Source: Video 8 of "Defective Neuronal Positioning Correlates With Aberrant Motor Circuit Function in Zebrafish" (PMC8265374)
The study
The authors use the zebrafish mutant off-limits (olt), which lacks frizzled3a function. It was already known that in this mutant the facial branchiomotor (FBM) neurons, which innervate jaw and gill muscles, do not migrate out of their birthplace, rhombomere 4 (r4); in wildtype they move back to r6/7. The authors examine the jaw motor circuit in these fish.

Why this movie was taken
It records activity of branchiomotor neurons in a living 7 dpf olt mutant; a companion movie shows a wildtype sibling. Single panel, dorsal view of the hindbrain, anterior to the left, single confocal plane. Tg(zCREST1:GCaMP6s) puts a calcium sensor in branchiomotor neurons (green, brighter when calcium rises). FBM neurons lie in r4 and trigeminal motor neurons (nV) in r2; printed labels mark r2, r3 and r4. The larva was paralysed with alpha-bungarotoxin and mounted in agarose. Recorded at 2 frames per second for 5 min, played 12.5 times faster; the file contains repeated frames. No clock or scale bar.

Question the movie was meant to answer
Does calcium in the branchiomotor neurons of this mutant change over time and, if so, where and how often?

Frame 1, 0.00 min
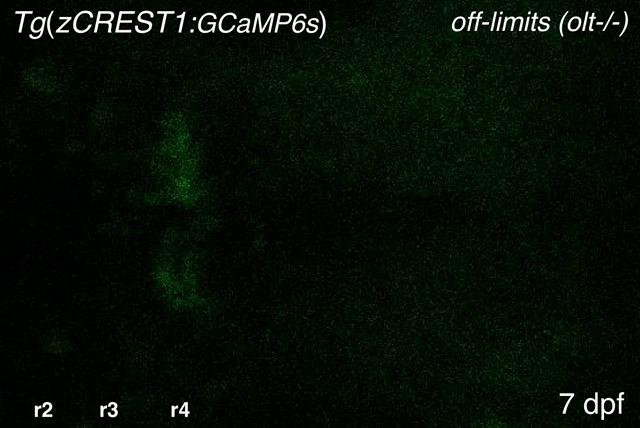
The facial branchiomotor (FBM) neurons of this mutant sit in r4, where they were born, as two clusters facing each other across the midline. No comparable cluster appears behind them, where wildtype FBM neurons would settle in r6/7, which fits the known migration failure without Frizzled3a, a planar cell polarity receptor. Weak patches further lateral at the r2 level are probably trigeminal motor neurons (nV).

In zebrafish generally, nV and FBM neurons drive the muscles that open and close the jaw and move the gill covers, and premotor circuits in the hindbrain provide their rhythmic input. When a motor neuron fires, calcium enters through voltage-gated channels and GCaMP6s brightens, then fades over a second or more, so closely spaced spikes merge into one rise. Alpha-bungarotoxin blocks acetylcholine receptors at the muscle, so the jaw stays still while the central circuit can remain active. The recording therefore asks whether misplaced neurons still receive drive, and whether they act together.

At this moment both FBM clusters give a dim signal, one side somewhat stronger, and nV is barely detectable. This is probably near resting calcium, but a single frame cannot separate calcium level from sensor expression or depth in the focal plane.

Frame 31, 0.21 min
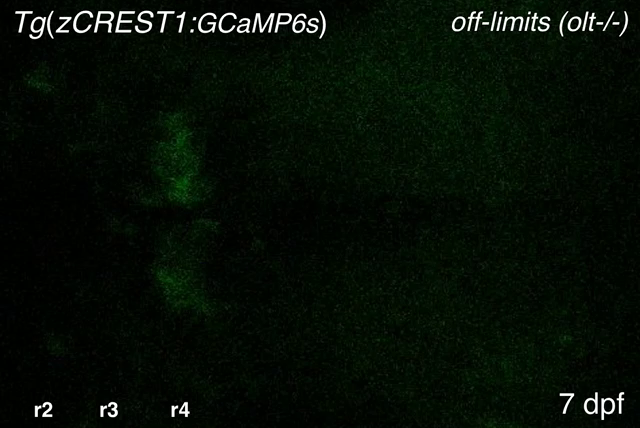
The branchiomotor neurons stay quiet over these roughly 12 seconds. Both FBM clusters in r4 keep the same dim GCaMP6s signal, and the probable nV patches in r2 remain barely above background, with only noise-level flicker. Neither side shows a rise and decay of the kind a burst of motor neuron spikes would produce, so there is no sign yet of a shared rhythmic drive reaching these cells.

The stronger signal on one side, including a brighter spot near the midline, persists throughout. A single burst would have largely faded by now, so this asymmetry more likely reflects sensor amount, cell packing or depth in the focal plane, although steady firing could also hold calcium at a constant level. Isolated spikes in a few cells could be lost in the noise. A short silence like this gives a baseline for comparison; it does not show that the misplaced neurons lack input.

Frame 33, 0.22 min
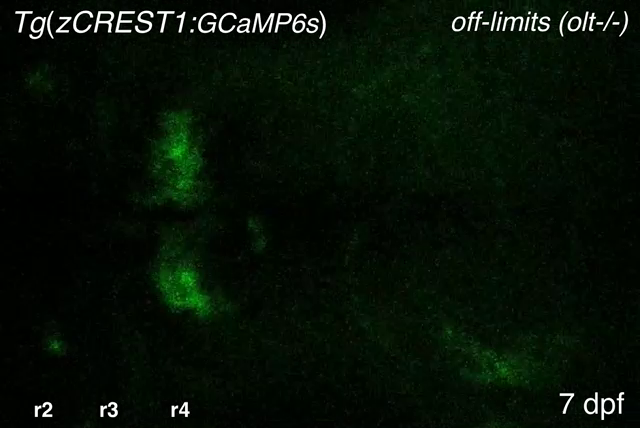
Calcium rises together in the FBM clusters on both sides of r4, the first sign that these misplaced neurons may receive shared drive. Within about a second, GCaMP6s brightens well beyond the earlier flicker. The initially dimmer cluster gains most, especially its lateral half, so the earlier side difference is not fixed. The nV patch on that same side becomes a compact bright spot, while its partner hardly changes. A curved lateral band also appears in the caudal hindbrain on that side, probably vagal motor neurons, suggesting the event extends beyond the jaw nuclei. A small patch near the midline behind r4 brightens as well.

The other cluster also gains along most of its length, including the part near the midline and its faint medial extension, which is what a calcium rise would do. The clusters keep their place and outlines, so any sideways movement is far smaller than the clusters themselves. A slight shift in depth through the single focal plane remains an alternative. A gradual decay with these outlines kept would favour firing; a lasting change would favour a shift.

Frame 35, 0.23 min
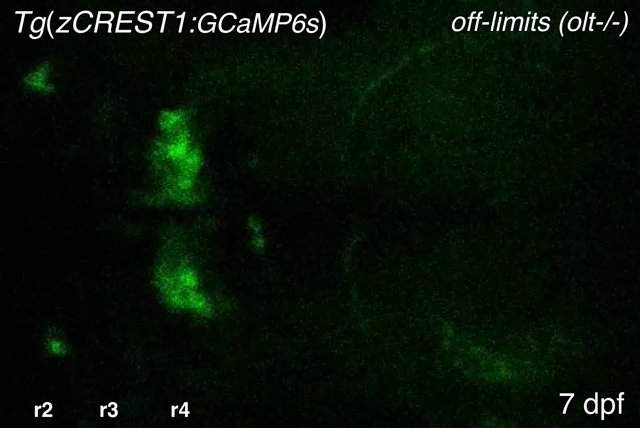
Activity now involves the jaw nuclei on both sides: the FBM cluster and nV patch that lagged in the previous frame brighten strongly. The nV neurons in r2 become a compact group, and discrete spots, perhaps individual cell bodies, stand out along the FBM cluster, including its lateral end. The opposite FBM cluster gains a little more and its nV group brightens much further, so both sides are still rising. The misplaced FBM neurons are active with nV, as expected if both receive common premotor drive. The lag between sides is under a second, and line-by-line scanning could create it if the event began partway through a frame: the groups already bright in the previous frame are mostly those further toward one side of the field.

The probable vagal band has passed its peak but has lost only about a tenth of its rise, so nothing here is too fast for GCaMP6s. Faint curved outlines appear on both sides of the caudal hindbrain, roughly at the r6/7 level; they could be labelled neurites or a few branchiomotor cells, or a slight change of focus. The FBM clusters keep their place and outline, so firing is the better reading, and the coming decay remains the key test.

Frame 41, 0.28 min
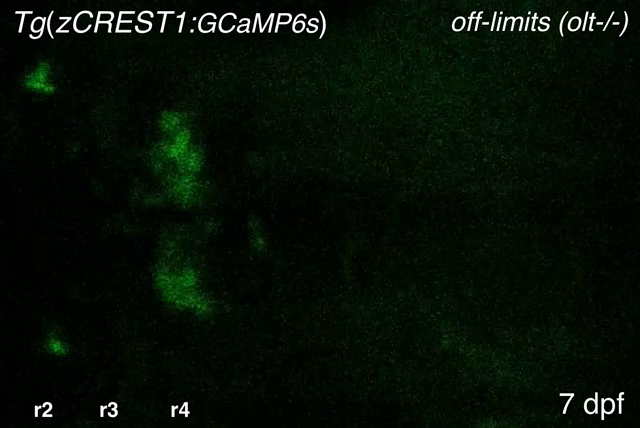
Calcium is now falling in the FBM neurons on both sides of r4, as expected after a burst of firing. Over about three seconds the two clusters fade together and gradually, at a rate plausible for GCaMP6s, while keeping the outlines they had at the peak. By the test set earlier, this favours a real calcium transient over a lasting focal shift, so the unmigrated neurons probably fired together, consistent with shared drive.

The small patch near the midline behind r4 and the probable vagal band fade too. The band loses half its rise in about two and a half seconds, the same pace as the FBM clusters, so it behaves like calcium in firing neurons. The nV groups in r2 behave differently: one stays about as bright as before and the other dims only slightly. Those neurons may still be firing, or clear calcium more slowly. The faint curved outlines further back are fading as well, so they may be labelled structures that took part; a slight change of focus is not ruled out.

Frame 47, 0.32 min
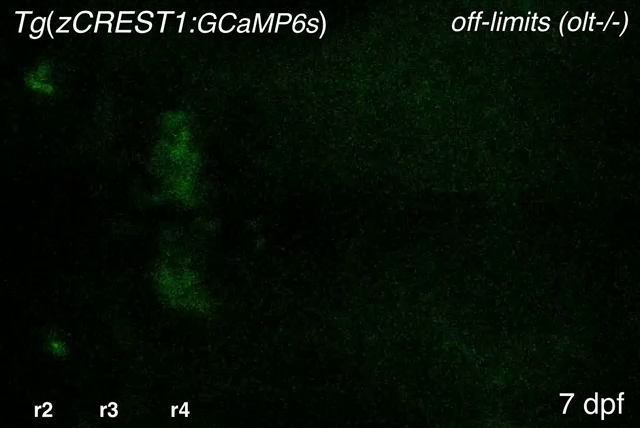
Calcium keeps falling in the FBM neurons on both sides of r4, and the nV neurons now join the decline. Over about two seconds both FBM clusters dim steadily without a rebound, so no second burst large enough to reset the signal has reached them. Both nV groups in r2 fade within unchanged outlines. This weakens the idea that a residual displacement was holding them bright, and suggests they took part in the same event but fired longer or cleared calcium more slowly than the FBM neurons.

The small patch behind r4 and the probable vagal band have almost returned to background, as expected if their rise was smaller or ended sooner. The decline has now lasted roughly five seconds, slow for a single spike but plausible for GCaMP6s after a burst. So far this is one shared transient, too little to tell whether the drive is rhythmic.

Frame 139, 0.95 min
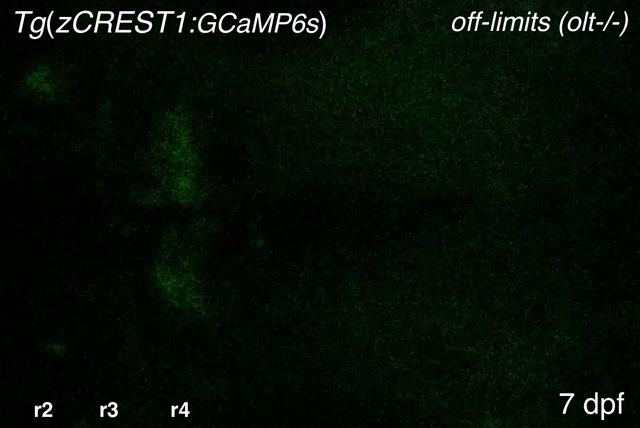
The FBM neurons in r4 go through a second shared calcium transient, so the first was not a one-off. Both clusters first return to their dim resting level within about 20 seconds of the first rise. From about 0.67 min calcium climbs in steps on both sides, peaks near 0.76 min at roughly a quarter of the first rise, and has faded about six seconds later. The two events are roughly half a minute apart, suggesting sparse, recurring drive to the misplaced neurons, though two events cannot establish a rhythm.

The nV group on the side with the stronger resting FBM signal brightens too and fades more slowly, as before. Its partner does not respond above the flicker, so nV recruitment probably varies between events. The FBM neurons near the midline, including the medial extension of one cluster, brighten strongly, as does the small patch behind r4, whereas the lateral end of that cluster, which was bright in the first event, barely changes. This weaker burst therefore probably recruits only part of the FBM population. No clear vagal band accompanies it.

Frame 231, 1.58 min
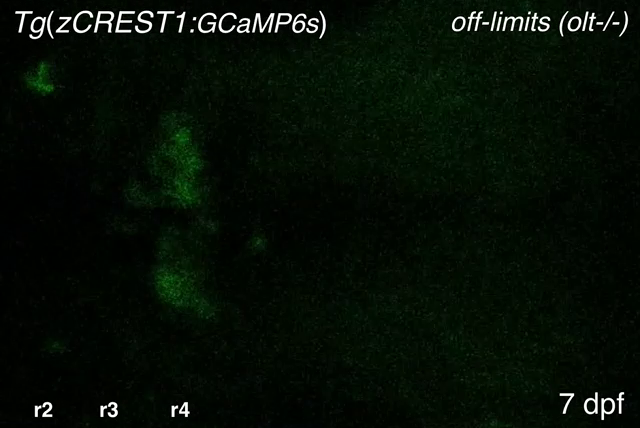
The misplaced FBM neurons receive shared drive three more times, at shorter and irregular intervals. Both r4 clusters brighten clearly near 1.00 min, again near 1.36 min and again near 1.57 min, returning close to rest or part-way between them. The three rises are of similar size, each well above the flicker, and follow the previous one by about 15, 21 and 13 seconds, so the earlier half-minute spacing does not hold as a steady rhythm. Bilateral rises, decay and recovery within the same outlines favour repeated bursts.

The burst at 1.00 min is accompanied, from its first moment, by a small spot in the caudal, lateral hindbrain on the usually lagging side, further back than the first event's band; it is probably a different set of vagal motor neurons and fades within about three seconds. The nV group that responded before gains little at 1.00 min, more at 1.36 min and most at 1.57 min, while its partner stays near rest, so nV recruitment is uneven. The medial extension of one FBM cluster and the small patch behind r4 follow all three rises, whereas the lateral end of that cluster stays quiet, so these smaller bursts again draw mainly on cells nearer the midline.

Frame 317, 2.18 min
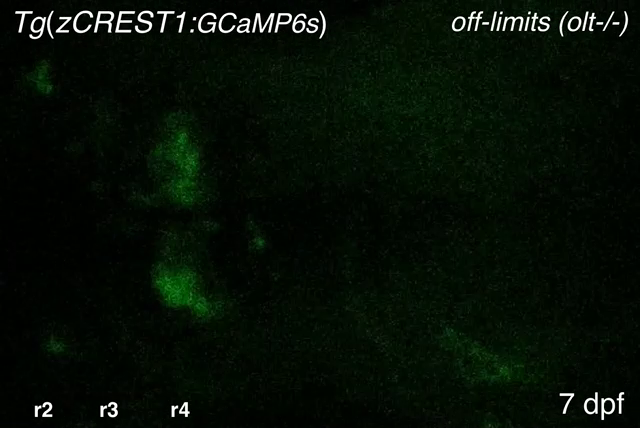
The FBM neurons in r4 fire again after a pause, in a series of bursts that grows. Calcium falls through most of its range within about 6 seconds of 1.58 min and stays near rest until about 2.02 min. A small bilateral rise follows at 2.03 min, then a larger one at 2.12 min, about 33 seconds after the last clear burst and stronger than any since the first. It raises the medial extension of one FBM cluster, the small patch behind r4 and the usual nV group, but neither the other nV group nor the probable vagal band. Calcium is partly cleared by 2.16 min, and then a new, stronger burst begins at 2.18 min.

At this onset the side that usually lags has the brighter FBM cluster, and its nV group, silent at 2.12 min, starts to rise; the opposite nV group is still fading from the burst at 2.12 min. The probable vagal band reappears on the lagging side, absent a moment earlier. Together with the weak response of that nV group and of the lateral FBM cells in the smaller bursts, this suggests two recruitment patterns: smaller bursts confined to part of the FBM pool and one nV group, and larger ones that reach both nV groups and vagal neurons.

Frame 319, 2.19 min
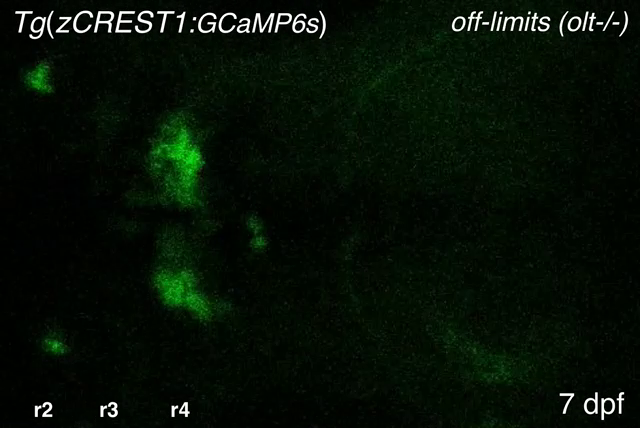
The FBM neurons in r4 continue their burst, and the side with the stronger resting signal now catches up. Within about a second its cluster doubles in brightness, with bright spots inside it, and its nV group recovers strongly. The opposite FBM cluster gains further and its nV group more than doubles, so calcium is now high in the jaw nuclei on both sides. The small patch behind r4 also strengthens and shows a second spot.

The first event showed the same order. That could reflect a real lag in drive between the two sides, but line-by-line scanning would produce it too if onset fell partway through a frame.

The probable vagal band holds most of its gain, and a faint curved outline reappears in the caudal hindbrain, as in the first event. In the wildtype sibling's recording, labelled neurons in a similar caudal, lateral position also brighten briefly at the start of FBM bursts, so vagal motor neurons joining the onset is the better reading here. A slight tissue movement may accompany the burst, but it is small compared with the clusters, and the FBM outlines persist.

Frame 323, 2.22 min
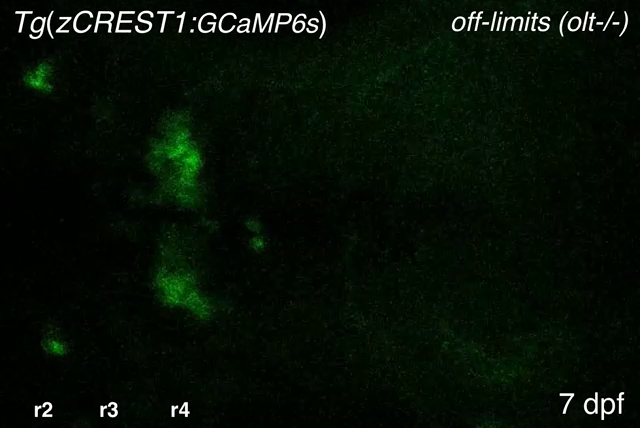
The burst in the misplaced FBM neurons has passed its peak, and calcium is now being cleared. Over roughly two seconds both r4 clusters dim together, moderately and without a rebound, while keeping their outlines. No large new volley has reached them, and the pace suits GCaMP6s decay better than the tissue slipping out of focus. The nV neurons in r2 hold most of their signal on both sides, so FBM leads and nV trails in the decline, as in the first event. Longer nV firing or slower calcium clearance could explain this.

The small patch behind r4 is clearly two spots, probably single cells or tiny groups, which fade a little less than the FBM clusters. Only the rear one brightened clearly in the smaller bursts; both respond in the large ones. They lie near the midline at about the level of r5, where the wildtype sibling also has a labelled cell that brightens with FBM, so they may be a few FBM neurons that left r4. Another branchiomotor or efferent type is possible; this movie cannot tell.

The probable vagal band has lost about half its rise within three seconds of its onset, a gradual decay that suits calcium in firing neurons.

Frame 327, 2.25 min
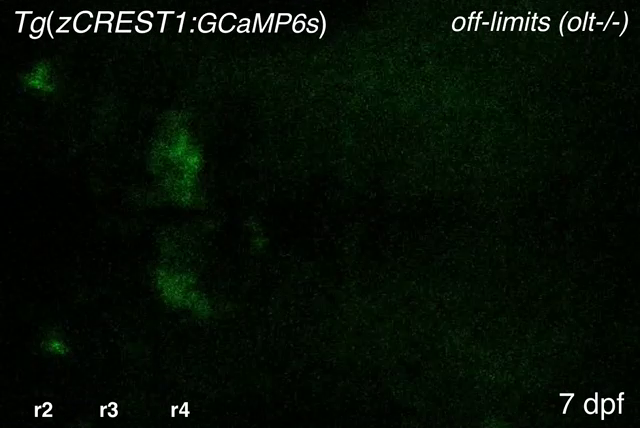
The branchiomotor neurons keep clearing calcium from this burst, with no sign of renewed firing. Over roughly two seconds both FBM clusters in r4 dim step by step and by a similar amount, within fixed outlines, and both remain above rest. This matches the first event and supports a brief shared drive that has ended, followed by slow extrusion and buffering of calcium and slow unbinding from GCaMP6s.

The nV neurons in r2 now dim too, with one group shrinking to its brightest spot, but they lose only about a third of their remaining rise while the FBM clusters lose more than half. Their decline again trails that of the FBM cells, so the delay recurs across bursts, though its cause stays open.

The two spots behind r4 lose more than half of their remaining signal, the same share as the FBM clusters. They look almost gone because they are small and dim, not because they clear calcium faster, and this shared pace fits cells of the same kind. The probable vagal trace is almost gone, consistent with a rise that ended early in the burst.

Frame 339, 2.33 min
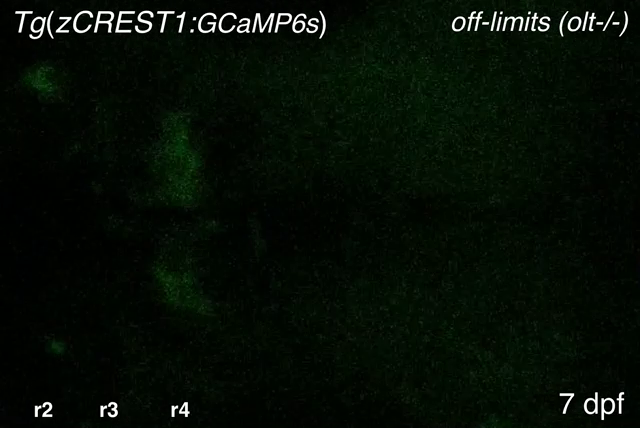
The branchiomotor neurons bring this burst to a close, with calcium now near rest in the FBM clusters and low in the other groups. Over about five seconds both clusters in r4 lose almost all of their remaining GCaMP6s signal within the same outlines. No rebound exceeds the flicker, so there is no sign of a new volley. About eight seconds after the peak, this gradual fade fits calcium clearance and slow sensor unbinding after firing has stopped.

The nV neurons in r2 follow but have not caught up: one group loses its bright core yet keeps about a quarter of its peak rise, and the other shrinks to a faint spot. Their delay is a matter of seconds. Longer firing and slower clearance remain equally possible.

The two spots behind r4 have nearly merged with the background, and no vagal trace is distinct. Faintly outlined FBM clusters remain, as they did at rest, so part of this signal is probably baseline sensor fluorescence.

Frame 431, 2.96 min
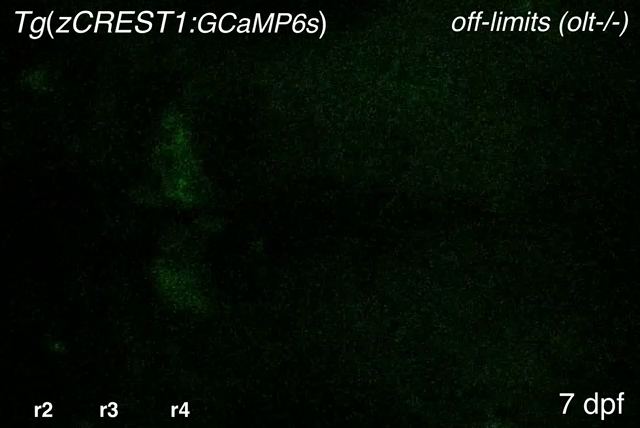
The branchiomotor neurons are in a pause: no shared burst appears over these roughly 38 seconds. Both FBM clusters in r4 settle to a dim, steady GCaMP6s level, a little lower than at the start of the recording, which could reflect bleaching or some residual activity at the start. Their small fluctuations, including a slightly brighter core on one side now, stay within the flicker. The last large burst began about 47 seconds ago, making this the longest gap between clear bursts so far. Drive to the misplaced neurons is therefore intermittent, with intervals from about 4 seconds, within the last pair of bursts, to more than 47. No shared rise is seen at any point in this pause, though sparse single spikes could have gone unseen.

The nV neurons in r2 finish their slow decline over the first 10 to 20 seconds and stay barely above background, so their lag behind FBM ends in the same quiet state. The faint medial extension of one FBM cluster is discernible again at rest, at about its usual level, so the focal plane has not changed lastingly.

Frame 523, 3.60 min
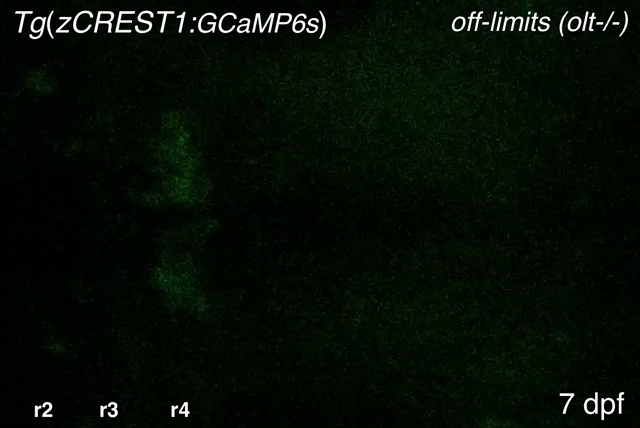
The branchiomotor neurons remain silent for another 38 seconds or so, extending the pause to about 85 seconds since the last large burst began. GCaMP6s stays at the dim resting level in both FBM clusters in r4, and the nV groups in r2 remain barely above background; small differences between moments are within the flicker. Sensor loss is an unlikely cause, because the clusters keep their resting brightness and outlines, although bleaching alone could not be judged from this.

The drive to these neurons therefore looks episodic: several bursts within about two minutes, then a long quiet. The premotor circuit has probably dropped into a less active state, which would silence FBM and nV together, but a fluctuation in a sparse, irregular input would look similar. Isolated spikes could still go unseen. No vagal band or curved caudal outline appears either, consistent with those features accompanying bursts, whether through firing or movement. The silence alone cannot be blamed on the mutation without the wildtype recording.

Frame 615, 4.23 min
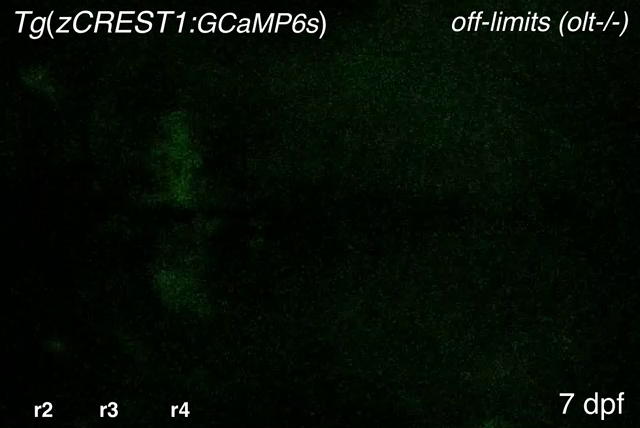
The branchiomotor neurons stay silent for another 38 seconds, so about two minutes have now passed since the last large burst began. Both FBM clusters in r4 hold their dim resting GCaMP6s level. One nV group in r2, the one that usually responds, may rise very slightly for several seconds near 4.1 min with no FBM change; it is barely above the flicker. A faint trace behind r4, where the small patch joined earlier bursts, is no brighter than the noise and comes without any FBM rise.

The silence is now about as long as the active period that held all seven clear bursts, which makes a chance gap in a steady, sparse input less likely, though seven events are too few to exclude it. A lasting drop in premotor drive is the better guess, perhaps from a change in the larva's internal state or a slow decline during mounting and imaging. Failing neurons would often show a sustained calcium rise, and none appears. Only a renewed burst would show that the circuit can still be recruited.

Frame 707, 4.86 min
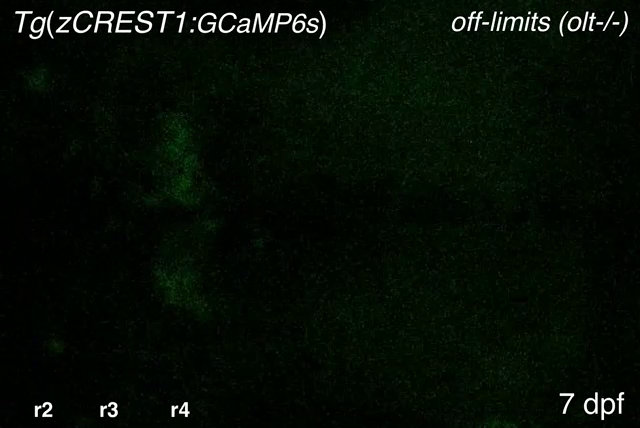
The branchiomotor circuit switches on again, ending a silence of just over two minutes. Both FBM clusters in r4 are at rest at 4.40 min and rising at 4.41 min, together with the nV group on the usually lagging side; the small patch behind r4 and the other nV group follow. The misplaced neurons can therefore still be recruited, so a reversible drop in premotor drive fits better than a lasting decline from mounting or imaging.

A small caudal, lateral spot on the lagging side is brightest at the very onset and fades within about three seconds. It lies where a spot marked the burst at 1.00 min, further back than the band of the two large bursts, so a particular set of vagal neurons probably joins the start. In one FBM cluster the part nearest the midline gains most, while its medial extension rises little and its lateral end stays quiet.

FBM calcium dips slightly, then rises again near 4.51 min as the nV group on the lagging side reaches its peak, so a second volley or prolonged firing is probable. The opposite nV group rises only weakly and slowly, the reverse of its dominance in the smaller bursts; nV recruitment on the two sides can thus differ independently. The FBM clusters are back near rest by about 4.6 min and nV some seconds later. This is the seventh clear episode of the recording.

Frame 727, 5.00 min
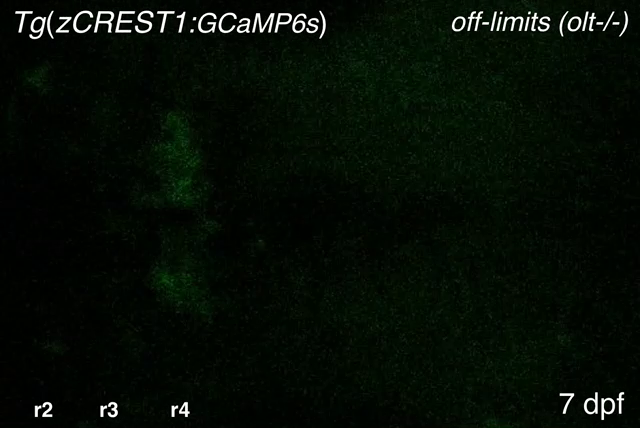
The branchiomotor neurons end the recording at rest, with no new burst in these last eight seconds or so. Both FBM clusters in r4 hold their dim GCaMP6s level, and the slightly stronger signal in the final sample is no larger than the flicker, so it cannot be read as an onset. The nV groups stay at rest too; the small bright spot on the usually lagging side comes and goes within the noise.

Over five minutes, calcium rose in seven clear episodes, one of them a closely spaced pair of bursts, 13 seconds to more than two minutes apart, in FBM neurons on both sides of r4 and, less evenly, in nV. FBM neurons that never migrated therefore remain excitable and probably share premotor drive with nV. The companion recording of a wildtype sibling also shows irregular FBM bursts shared by both sides, but calcium there is raised for about a third of the time, roughly twice as much as here, with no silence much longer than 50 seconds. One fish of each kind cannot show that the mutation causes this difference, and with the muscles paralysed, the movie cannot show whether the bursts would move the jaw properly.

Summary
Premotor circuits in the zebrafish hindbrain drive the trigeminal (nV) and facial (FBM) motor neurons that move the jaw and gill covers. Firing lets calcium in, and GCaMP6s reports this as a rise that fades over seconds. In this mutant the FBM neurons remain in r4 as two clusters flanking the midline. They rest until a bilateral rise at 0.22-0.23 min, probably a burst of firing, which loses half its height in about 2.5 seconds within fixed outlines. Smaller rises peak near 0.76, 1.00, 1.36 and 1.57 min; a slight one at 2.03 min and a stronger one at 2.12 min lead into a second large burst at 2.18-2.19 min. The nV neurons often join, unevenly between sides, and fade later than FBM. All groups then stay quiet for just over two minutes, until a double-peaked rise from 4.41 min, and are at rest again by 5.00 min. Shared premotor drive probably reaches these misplaced neurons in irregular episodes. Any tissue movement during bursts is small compared with the clusters, and the bilateral rises and slow decays favour firing.

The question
The movie clearly shows that calcium changes over time, where and how often. It rises in FBM neurons on both sides of r4, almost in parallel, and in nV of r2; a small patch behind r4 follows. Compare rest (0.00, 2.96, 5.00 min) with activity (0.23, 2.19 min). There are seven clear episodes in five minutes, the one at 2.1-2.2 min being a pair of bursts about 4 seconds apart; the others are 13 seconds to just over two minutes apart. FBM calcium is clearly raised for about a sixth of the time. In the wildtype sibling's recording FBM neurons, there in r6/7, also burst irregularly on both sides together, but are raised for about a third of the time, with no silence much longer than 50 seconds. With one fish of each kind this is a difference to test and not yet an effect of the mutation. Single spikes remain unresolved.

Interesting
The bursts come in two forms. The two large ones (0.23, 2.19 min) recruit the lateral end of one FBM cluster, both nV groups, two spots behind r4 and a probable vagal band. The smaller ones before the long silence recruit FBM cells nearer the midline, one spot and at most one nV group; the late one adds the other nV group. A more caudal, probably vagal spot marks the onset at 1.00 and 4.41 min. Wildtype caudolateral neurons also brighten briefly as FBM bursts begin, and the band fades as slowly as FBM, so vagal activity is likely; its identity needs a second marker. Different motor programs, such as breathing and swallowing, could lie behind the two forms, but that is a guess; volumetric imaging with muscle recordings would test it.

The nV signal outlasts the FBM signal after both large bursts, as it also tends to in the wildtype sibling, so the delay probably does not come from the mutation. The nV neurons may fire longer or clear calcium more slowly; paired electrical recordings with imaging would separate these.

The two spots behind r4 lie near the midline at about the level of r5 and rise and fade with FBM. They could be a few FBM neurons that escaped r4, or other branchiomotor or efferent cells; photoconversion and axon tracing would identify them.

Several bursts fall within two minutes, followed by about two minutes of silence. This could reflect switching premotor state, but with so few events chance remains possible. Longer recordings in several larvae, with premotor neurons and heart rate monitored, would test it.

